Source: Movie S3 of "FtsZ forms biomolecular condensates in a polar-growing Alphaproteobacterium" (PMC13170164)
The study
The authors examine how FtsZ, the tubulin-like bacterial cell division protein, from the Alphaproteobacterium Agrobacterium tumefaciens (FtsZAt) assembles, both as purified protein and inside living cells. FtsZAt has a disordered linker almost five times as long as that of E. coli FtsZ.

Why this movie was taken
FtsZAt was expressed in E. coli to separate its behaviour from that of its native partner proteins. E. coli strain WM7689 carries an IPTG-inducible plasmid for FtsZAt fused to the green fluorescent protein mChartreuse; green shows where the fusion is. Expression was induced with 100 µM IPTG for 2 h, then cells were suspended in water and mounted on an agarose pad made with M9-glucose medium at 50% strength. Single-panel widefield fluorescence time-lapse, 86 frames, with the printed clock running from 0 to 850 s (about 10 s per frame). Scale bar 5 µm.

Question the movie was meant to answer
How is FtsZAt-mChartreuse arranged in the cell after the move from water to diluted medium, and does that arrangement change over several minutes?

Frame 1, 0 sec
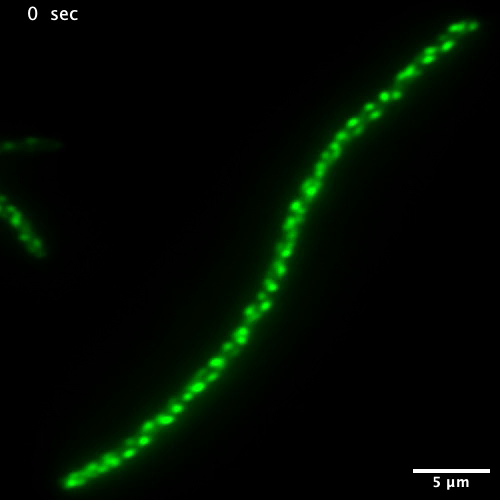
FtsZ is a tubulin-like GTPase. In dividing bacteria, GTP-bound subunits join into protofilaments, which membrane-anchoring partners gather into a midcell ring; GTP hydrolysis keeps subunits turning over. Each subunit's disordered linker joins its polymerising core to a C-terminal tail that binds those partners, and FtsZAt's unusually long linker could alter how filaments space and bundle. Here FtsZAt-mChartreuse is in a foreign host, without its Agrobacterium partners, though E. coli proteins may still interact with it. Water can swell the cells and draw out ions, so the move to diluted medium may restore solutes, and glucose may support GTP supply. The movie asks whether the fusion's arrangement then changes.

At the start, the main cell is a filament roughly 40 µm long, many times a normal E. coli length, so it has kept growing without completing division. FtsZAt is probably interfering with the host's division machinery. The fusion is concentrated in dozens of discrete foci from pole to pole, with no single dominant ring. Many foci lie in staggered pairs on opposite sides of the cell, suggesting assemblies near the envelope or pushed outward by the nucleoid. They could be condensates, short filament clusters, or parts of rings or helices; widefield resolution cannot separate these. A neighbouring cell shows similar foci.

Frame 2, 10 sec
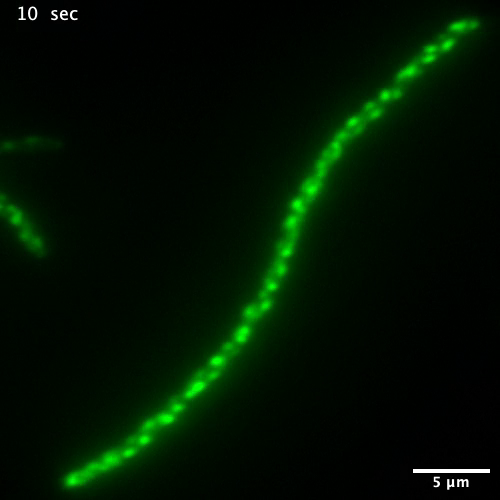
The FtsZAt assemblies hold their places over these 10 s. Almost every focus can be matched to one in the same position along the filament, including the staggered pairs, so the assemblies are not diffusing freely along the cell or merging on this timescale. Something probably restrains them, such as attachment to the envelope, crowding by the nucleoid, or simply their own size.

The contrast between the foci and the cytoplasm around them has dropped: gaps are partly filled and some close neighbours now run together, in the adjacent cell as well. This could be the first sign of subunits leaving the foci for the cytoplasm, or of short filaments extending between them, as ions and GTP supply recover. However, the haze outside the cell has risen too, so a small focus or brightness-scaling change could explain much of it. Dissolution would be supported if individual foci keep fading while the cytoplasm between them brightens.

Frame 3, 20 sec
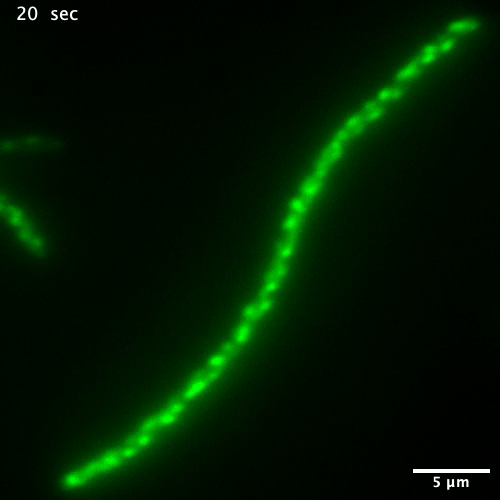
FtsZAt keeps the same set of assemblies, and nothing at 20 s yet shows that it has left them. The foci hold their positions; weaker ones in the lower half sink into the signal around them and some neighbours run together, while the largest stay compact. However, the haze around the cells has risen again, and a blurred version of the 0 s pattern would look almost the same. Small, closely spaced foci are the first to vanish under defocus, so their loss cannot be read as emptying.

The foci are not travelling toward one another, so any rearrangement is happening around fixed assemblies and not by their fusion. Exchange could be fast enough to matter already: in other work, E. coli Z-rings turn over within 10-30 s (PMC2938336). Dissolution therefore remains possible but is not supported here, and no filament is resolved.

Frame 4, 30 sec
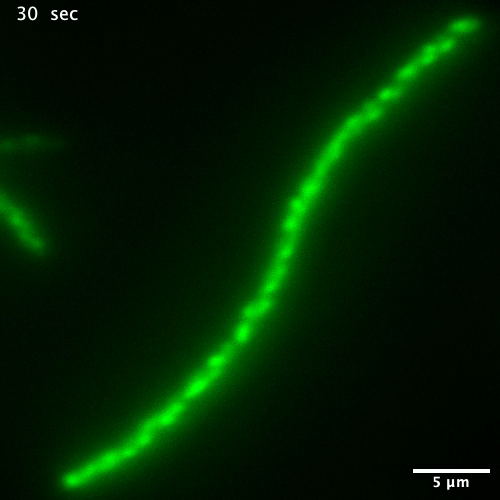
FtsZAt may be starting to link neighbouring foci, but most of the smoothing seen at 30 s is optical. Both cells have lost focus further, and blurred foci would account for most of the pattern, while the largest assemblies keep their positions and remain the brightest points.

The exception is in the lower half, where the joining signal does not fill the cell evenly. It weaves from side to side and links formerly staggered foci, where blur alone would leave them as separate rounded spots. Free subunits would not stay in such a track: GFP diffuses in E. coli at about 3-14 µm²/s (PMC3182251), fast enough to cross a cell this narrow in well under a second. Some of the fusion is therefore probably held in assemblies, perhaps short filaments growing between foci. That slightly favours rearrangement over simple dissolution, but no filament is resolved; structures that outlast the blur would settle this.

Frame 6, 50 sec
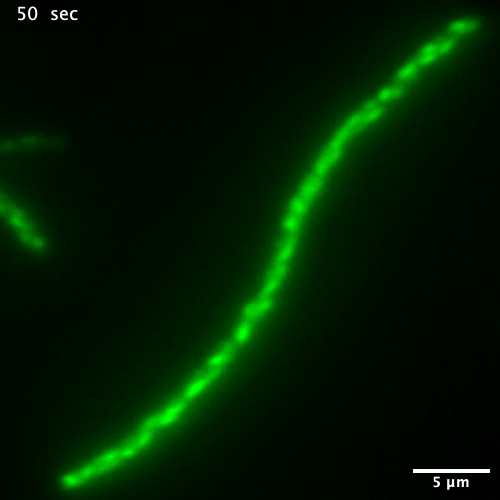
FtsZAt now appears to be held in elongated, linked assemblies rather than separate foci. The largest foci keep their places, but many are drawn out along the cell and joined by narrow, oblique bands that pass from one side to the other, giving parts of the filament a braided look. Dispersed subunits would leave an even glow, so this favours subunits, or short protofilaments, being added between existing assemblies, which may act as seeds. The bands could be parts of helices, which E. coli FtsZ can form when overproduced, or side-by-side bundles; widefield cannot tell.

The image was haziest at 40 s and is sharper at 50 s, with contrast returning in the neighbouring cell too, though focus is still softer than at 20 s. The links survive the sharper focus, and blurred foci alone would not produce them, so defocus does not explain them fully and simple dissolution now looks less likely.

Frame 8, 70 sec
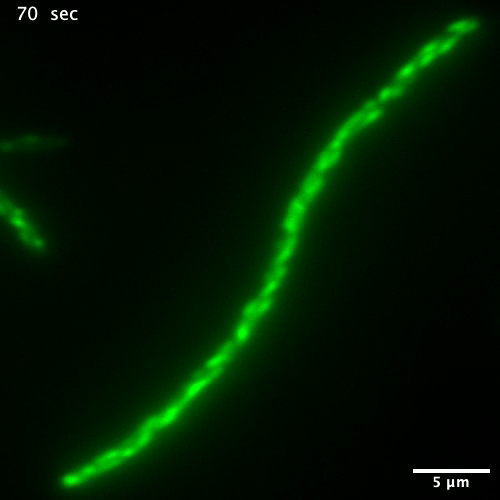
FtsZAt is now clearly held in short, slanted strands, and the positions of the assemblies have barely changed. In the lower half, bright foci continue into narrow streaks that run obliquely along the cell, some side by side with a dim line between them. Toward the upper pole, several assemblies lie as overlapping oblique segments. This favours filaments or bundles over rounded condensates, with material added to or rearranged around the existing foci. Lateral attraction between protofilaments could bundle them, and the cell's narrow width probably steers long bundles toward its axis. The slant would suit partial helices, but no complete turn can be traced.

Focus sharpens steadily through 60 and 70 s while the pattern changes little, so most of these strands probably existed at 50 s. They are not only a focus effect, however: at 20 s, in a similarly soft image, the lower half still showed separate foci where strands now run. The fusion has therefore been rearranged within about 50 s, fast enough for growth from, or between, the existing assemblies.

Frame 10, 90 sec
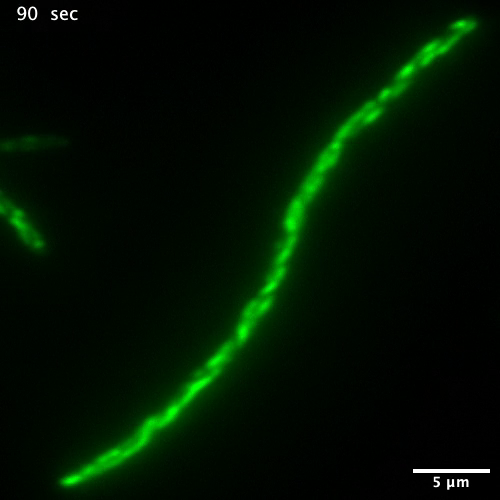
FtsZAt is settling into longer, thinner and more continuous strands, without moving its assemblies along the cell. In the lower half, what were bright foci with streaks between them now read as one sinuous strand several micrometres long, which crosses the cell at the same sharp bend throughout. Near the lower pole, the compact polar focus has become a tapered streak that leads into two closely spaced lines. Subunits leaving the dense foci and joining, or annealing into, neighbouring filaments could do this, with GTP-driven turnover making that exchange possible.

The change is gradual through 80 s, and haze continues to fall, so sharper focus accounts for part of the thinning. It cannot account for the strands themselves: at 10 s, in an equally soft image, the same stretch of cell held a row of separate foci. Remodelling within the first minute and a half is therefore real. The upper half changes less, keeping its short, oblique, overlapping segments, so remodelling is probably uneven along the cell.

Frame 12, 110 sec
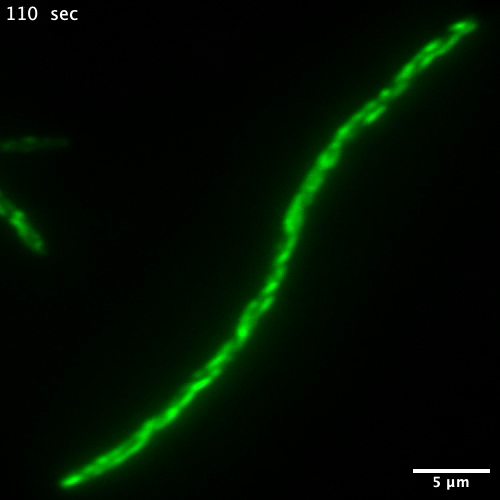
FtsZAt largely keeps its strand network over these 20 s, with modest refinement rather than a new rearrangement. The sharp bend in the lower half and the overlapping strands above it stay in place. Assemblies that lasting are either restrained or stabilised by bundling, although subunits could still be exchanging within them without altering the outline.

The clearest gain is toward the two poles: the paired lines near the lower pole separate more distinctly, and near the upper pole short oblique segments now read as slender, side-by-side strands. The upper half is therefore not staying behind as much as I suggested at 90 s. Further bundling or end-to-end joining could do this, but focus has sharpened by about a quarter and could do it too.

Brightness is not evening out along the cell. Compact bright spots remain along the strands, some standing out more than before, so emptying of the foci is not supported here. They could be leftover dense assemblies, or places where strands cross or overlap.

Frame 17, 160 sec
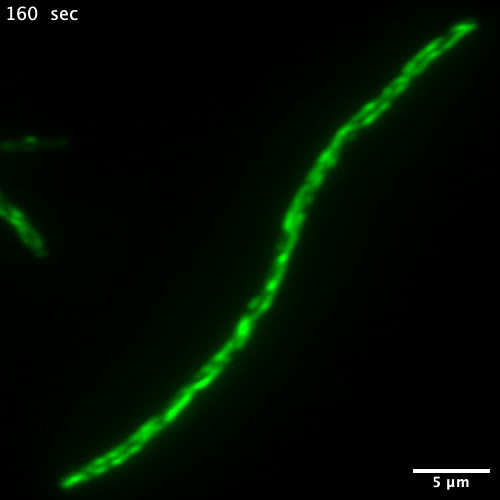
FtsZAt is now being rearranged within the strands, which exchange local connections while the main landmarks stay in place. In the lower half, the link at the sharp bend thins gradually and leaves a dim gap, while just above it separate bright spots fill in to form one straighter bar about 2-3 µm long. Further up, an elongated assembly draws into a compact bright body, leaving a small segment beside it. Near the upper pole, short oblique pieces lengthen into paired strands.

Joining and parting side by side suit a dynamic polymer: subunits leaving weak links could be added to neighbouring bundles, or whole filaments could slide, break and anneal. Bundling would favour the straighter bars. Strands shifting out of the focal plane could mimic a break, and focus improves until about 130 s. It then changes little while the gap deepens further and the bar forms, so a general focus change does not explain them. The long continuous strand I described at 90 s was therefore not a lasting structure, or was neighbouring segments that only appeared joined.

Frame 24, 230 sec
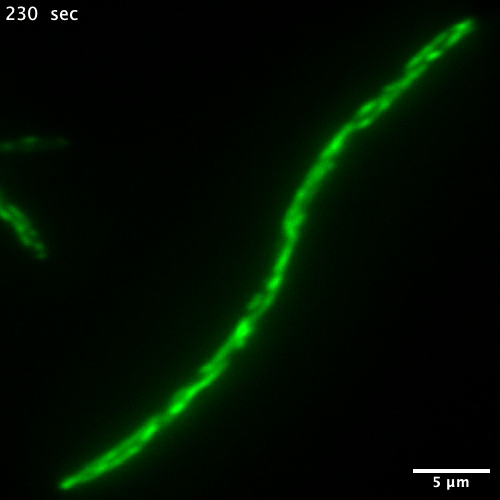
FtsZAt continues to lengthen and align its strands along the cell while its main landmarks stay in place. In the upper-middle region, separate bright spots blend into smoother strands. Near the lower pole, broken streaks become longer, nearly parallel lines, and near the upper pole paired strands border a dim gap. Subunits leaving short assemblies and joining neighbours, or protofilaments annealing end to end, could do this, with lateral contacts holding them parallel and the narrow cell steering them lengthwise.

Remodelling remains local. By 200 s the straight bar above the sharp bend has become a slender strand alongside a shorter bright segment, so the bar I described at 160 s was not a stable end product. The dense body further up and the dim gap at the bend persist, perhaps because tightly bundled material exchanges slowly. Focus softens at 180 s, but the altered bar outlasts that blur. Focus softens again by about a third between 200 and 230 s, which must contribute to the smoother look elsewhere.

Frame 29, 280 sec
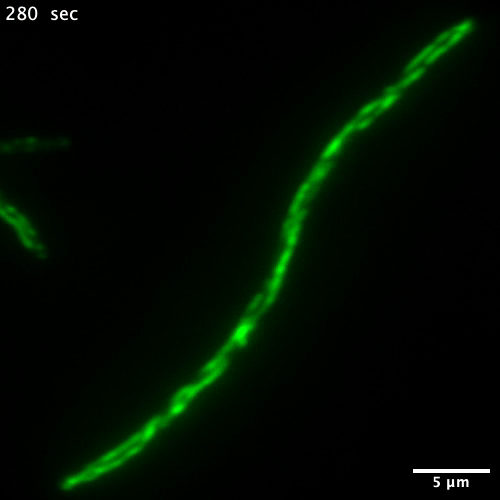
FtsZAt keeps evening out along its strands while the network stays in place, so exchange is probably local. In the slender strand midway along the cell, a bright spot at the lower end fades into an even line by about 250 s, and the short segment beside it narrows into an oblique streak. Near the upper pole, a bright spot also gives way to two long, nearly parallel strands. Subunits leaving dense spots and joining neighbouring filaments, or filaments sliding along one another, could do this. The smoothness survives the sharper focus at 280 s, so the haze I suspected at 230 s does not fully explain it.

The trend is not uniform: a short stretch below the upper-pole pair brightens from about 260 s, and the dense body in the lower half persists, perhaps as a tight bundle or an overlap. Just below it, two strands now border a small dim gap, but this emerges mainly as focus improves, so it may be newly resolved rather than newly formed.

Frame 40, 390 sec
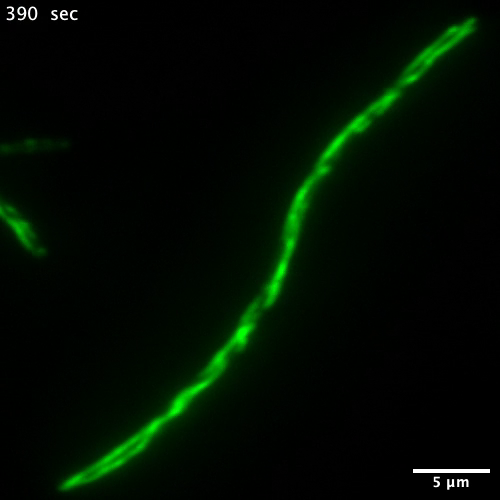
FtsZAt is consolidating neighbouring pieces into longer, smoother strands, while some weak connections between strands are lost. Below the persistent dense body, a small hooked loop closes by about 320 s into one thicker strand, and the dim gap at the sharp bend, open since 160 s, gradually fills from about 340 s, so the strand now runs on toward the paired lines at the lower pole. In the upper half, a bright spot gradually spreads into an even strand several micrometres long. Lateral bundling, with subunits or short filaments joining at strand ends, could do all three.

Just above the dense body, a faint side segment opens into a narrow loop by 320-340 s. Its link to the strand above then thins, leaving that strand with a blunt end by 390 s. A similar break isolates the paired strands near the upper pole. Local exchange could drain weak links into thicker bundles, though a strand tilting out of focus could also look broken.

The signal reaches at most about 0.2 µm farther along the cell axis than at 280-310 s. This is too small to establish cell growth or strands extending into the poles.

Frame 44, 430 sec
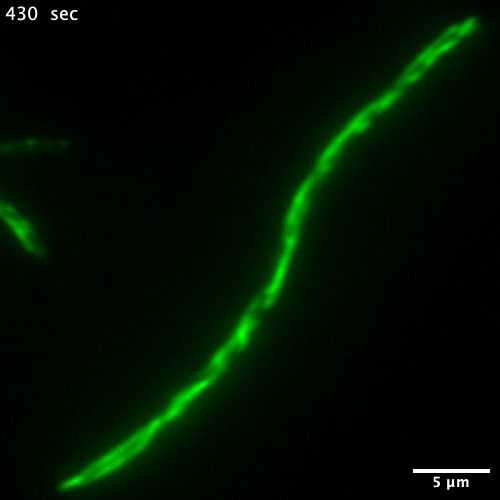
FtsZAt changes little in overall layout over these 40 s, with small rearrangements between neighbouring bundles. The strand next to the paired lines near the lower pole looks straighter and more even along about 3 µm, but its swollen end is no narrower than at 390 s. Focus has softened by about a third, and that alone would smooth it, so straightening is not established. The former gap at the sharp bend continues to fill, joining this strand more firmly to the paired lines. In the upper half, a short side spur folds into the neighbouring strand by about 410-420 s. Lateral contacts between protofilaments could favour this: a protruding piece gains contacts by lying alongside its neighbour, and subunit exchange or sliding would let it do so without the whole bundle moving.

The dense body persists, and the blunt-ended strand above it has not rejoined, so that break looks lasting rather than a brief tilt out of focus. The paired lines at the lower pole are less distinct, as expected from the softer focus. Apart from the softening, the signal does not reach clearly farther at either pole, so this interval adds no support for growth.

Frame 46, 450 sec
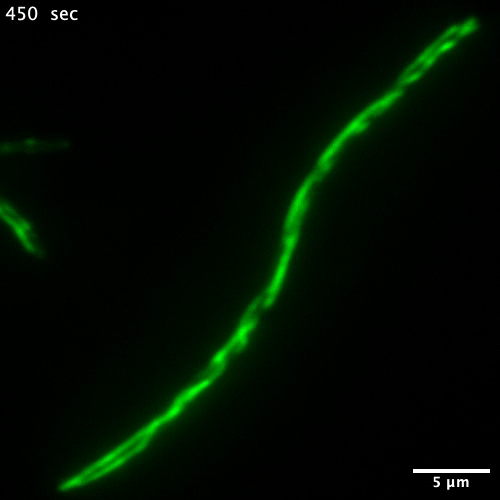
FtsZAt mostly keeps its bundle network over these 20 s, and the clearer detail probably comes from better focus, since haze falls steadily in both cells. The paired lines near the lower pole separate again along several micrometres, so their blurring at 430 s was optical and the two bundles had not merged. They have stayed distinct for minutes, meeting only near their ends, so lateral attraction evidently does not quickly zip every neighbouring pair together.

The persistent dense body now looks less like a solid mass: a slender strand runs into it from below, with a short spur beside it and fainter strands above. This favours overlapping or branching bundles over a condensate, although some material could also have left it. The bar next to the paired lines still shows a shallow kink, but its lower end is slimmer than at 390 s in an equally sharp image, so a little of the straightening is real. The blunt-ended strand remains separate, which supports a lasting break.

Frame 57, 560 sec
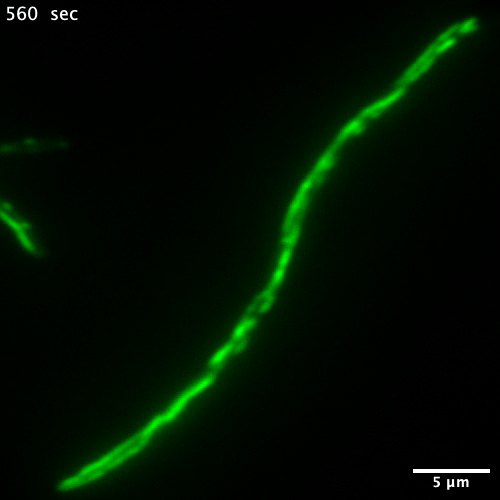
FtsZAt is still exchanging material locally, thickening some bundles while others fragment. The blunt-ended strand in the middle of the cell gains a small hook by about 500 s, which becomes a loop around a dim centre by 540-560 s. It now meets the faint strands above the dense body, so the break I called lasting has probably been partly bridged. Bending or splaying of the bundle's end could form such a loop, as could new filaments joining it. Just above, the once-even strand breaks up into two short bright segments from about 530 s, showing that smoothing can reverse as subunits or filaments redistribute.

Below the dense body, the hooked connection to the next bundle is lost, leaving two separate ends, while that lower bundle becomes more even. The gap between the paired lines toward the lower pole is shallower by 520 s than at 480 s although focus is equally sharp, so lateral attraction may be drawing them together slowly, contrary to my 450 s reading; tilting of the pair could also narrow it. The further fading by 560 s comes with softer focus and adds little.

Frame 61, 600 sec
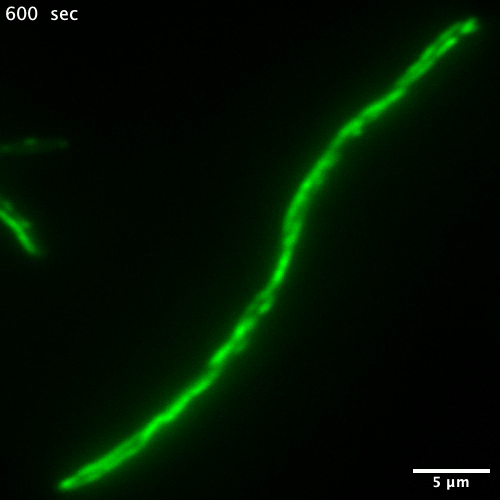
FtsZAt is partly rejoining neighbouring bundles, reversing some of the fragmentation I described at 560 s, although softer focus makes it look more complete than it is. At the break below the dense body and its short bar, the upper end of the next bundle tapers into a faint, curved link by 590-600 s. The dense body and the bar themselves also become more continuous. In the middle of the cell, by contrast, the two short bright segments just above the loop blur toward each other, but both can still be told apart, so they have not become one even strand. Protofilaments growing or annealing across short gaps could make the new links, as could sliding within overlapping bundles.

The loop keeps its place, but its outer side shrinks toward a bright spot, perhaps as filaments fold in or leave it. Focus has softened by about a quarter since 560 s in both cells, which would also explain the fainter gap between the lower-pole lines and the weaker separation of the paired strands near the upper pole, so further zipping is unproven.

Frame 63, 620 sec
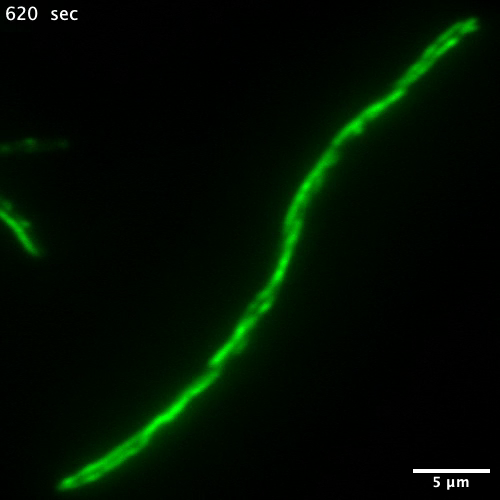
FtsZAt keeps its bundle network over these 20 s, with one modest local change: the dense body and the short bar below it, already nearly continuous at 600 s, now form a slimmer, straighter bar about 3-4 µm long. Filaments sliding or annealing along their shared length could do this, while the faint spur beside the bar stays separate. The loop above it also persists with its bright spot, so it is not simply collapsing, and the two bright segments above the loop are distinct again.

Haze falls in both cells, mostly by 620 s, so sharper focus explains part of the slimming. It also shows the break below the bar more clearly: the two bundle ends lie staggered on opposite sides of a narrow dim gap. The gap is nevertheless shallower than at 560 s, when focus was equally sharp, so the link I described at 600 s was partly real. The lines near the lower pole are again as separate as they were at 560 s, so they have not zipped further. Bundles probably often end beside one another, with lateral offset limiting end-to-end joining.

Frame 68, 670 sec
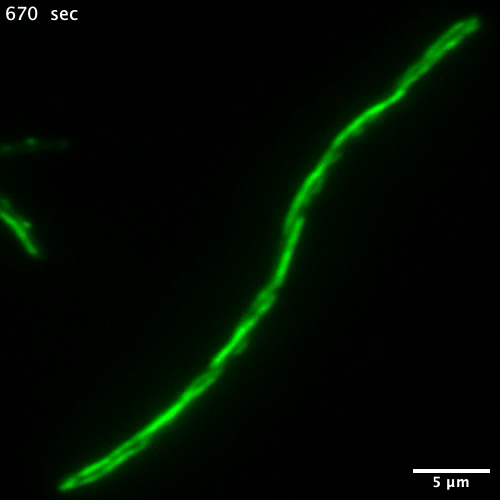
FtsZAt is straightening its bundles and partly separating strands at their ends. The kinked bundle below the break gradually becomes a smooth bar, while its upper end opens into two strands around a narrow dim gap, clear by 660-670 s. In the upper half, a bright side spur shrinks from about 650 s as its neighbour becomes one slender, even strand. Filaments sliding into register, or subunits leaving bent and protruding pieces for the main bundle, could explain both. Splaying at the end could reflect weaker lateral contacts there, or two bundles that were always only partly joined.

Near mid-cell, the two bright segments above the loop merge into one even, straight strand by 660-670 s, which acquires a blunt upper end beside the next strand, favouring overlap over end-to-end joining there. The loop narrows and its bright spot fades, so that spot was not a stable dense core.

Haze rises around 640 s and then falls, so sharper focus helps reveal the splits; the straightened shapes and the merger, however, survive it. The lower-pole lines remain separate, but the gap between them is shallower than at 480 s even though focus is at least as sharp, so slow, partial closing is still possible.

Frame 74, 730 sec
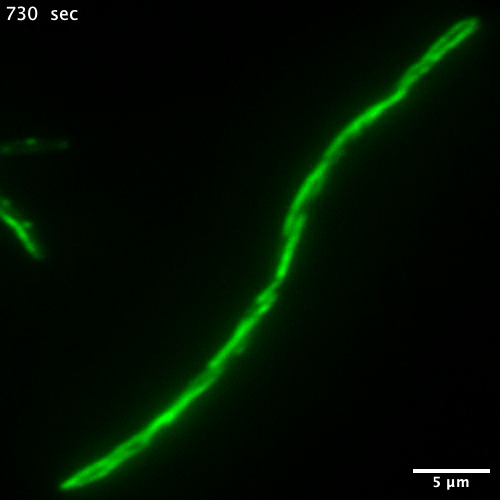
FtsZAt is still rearranging locally while most bundles hold their places. Near mid-cell, the loop opens into two short, oblique, staggered segments by about 690-700 s, and they persist to 730 s. A curved bundle may have broken or lost material at its turns, leaving its two sides, although the loop could always have been two overlapping pieces that only appeared joined.

Below the break, the two strands that had splayed at the bundle's end appear to draw together from about 700 s, leaving only a faint gap, and the bundle seems to run into the bar above. Lateral attraction could re-zip such an end, but focus softens by about a third between 670 and 730 s, so this closure is not established. In the upper half, a small side piece also blends into its neighbour, completing a trend that began in sharper images.

The softer focus also weakens the gap near the lower pole. The paired strands at the upper pole nevertheless remain distinct and now meet at a rounded tip, so parallel bundles can coexist without fully merging.

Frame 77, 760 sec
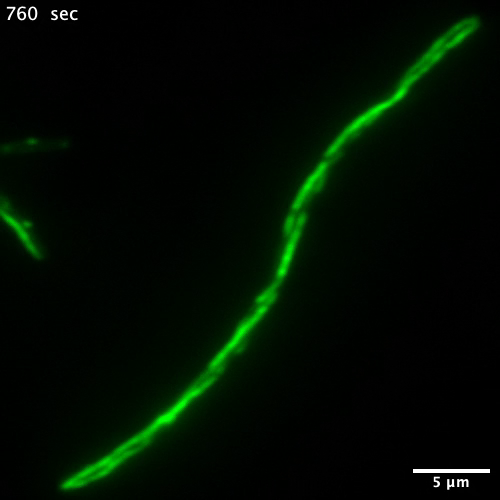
FtsZAt mostly keeps its bundle network, with one local change near mid-cell: the lower of the two staggered segments left by the opened loop joins the bar below it. A constriction still marks their junction at 730 s, but it fills in by about 750 s and the pair now reads as one nearly even strand. Protofilaments annealing or growing across the short gap could do this, as could sliding into register. Because detail sharpens over the same interval, blur is unlikely to explain the join. The upper segment stays separate as a short, hooked piece, and its link to the strand above looks thinner, so the former loop has been divided between neighbouring bundles.

Haze falls by 760 s, and two strands with a faint gap reappear at the bundle end below the break, so they had not fully zipped at 730 s. Toward the upper half, staggered bundle ends also separate more clearly, and the paired lines at both poles persist. These look newly resolved rather than newly formed, and again suggest many short, overlapping bundles rather than one continuous cable.

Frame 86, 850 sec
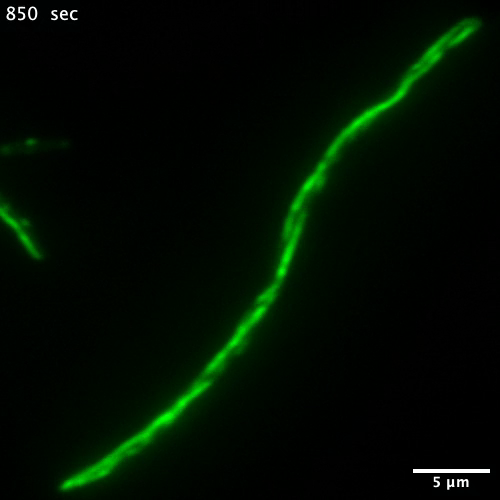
FtsZAt ends the movie with joins and breaks still occurring side by side. The bar above the break, nearly continuous since 620 s, parts into two staggered pieces from about 770 s while focus stays sharp. Below the break, the two strands at the bundle's end draw together, and by 850 s they form one tapered bar overlapping the lower of those pieces. Near mid-cell, the hooked piece left by the old loop stays joined to the strand above only by a faint link, and the gap between staggered ends in the upper half partly fills. The gap between the lower-pole lines is shallower at 820 s than in equally sharp images at 480 s, so that pair is probably closing or twisting together, while the upper-pole pair stays distinct. Lateral zipping, annealing, sliding or subunit exchange could do this.

Over about 14 minutes, the fusion has gone from about 45 foci to long, overlapping, mostly lengthwise bundles, with no dominant ring. Early focus changes obscure how quickly this began, but the later local joins and breaks support a dynamic polymer. Restored ions or GTP supply could drive it; without a control known to have been kept in water, the trigger remains a guess.

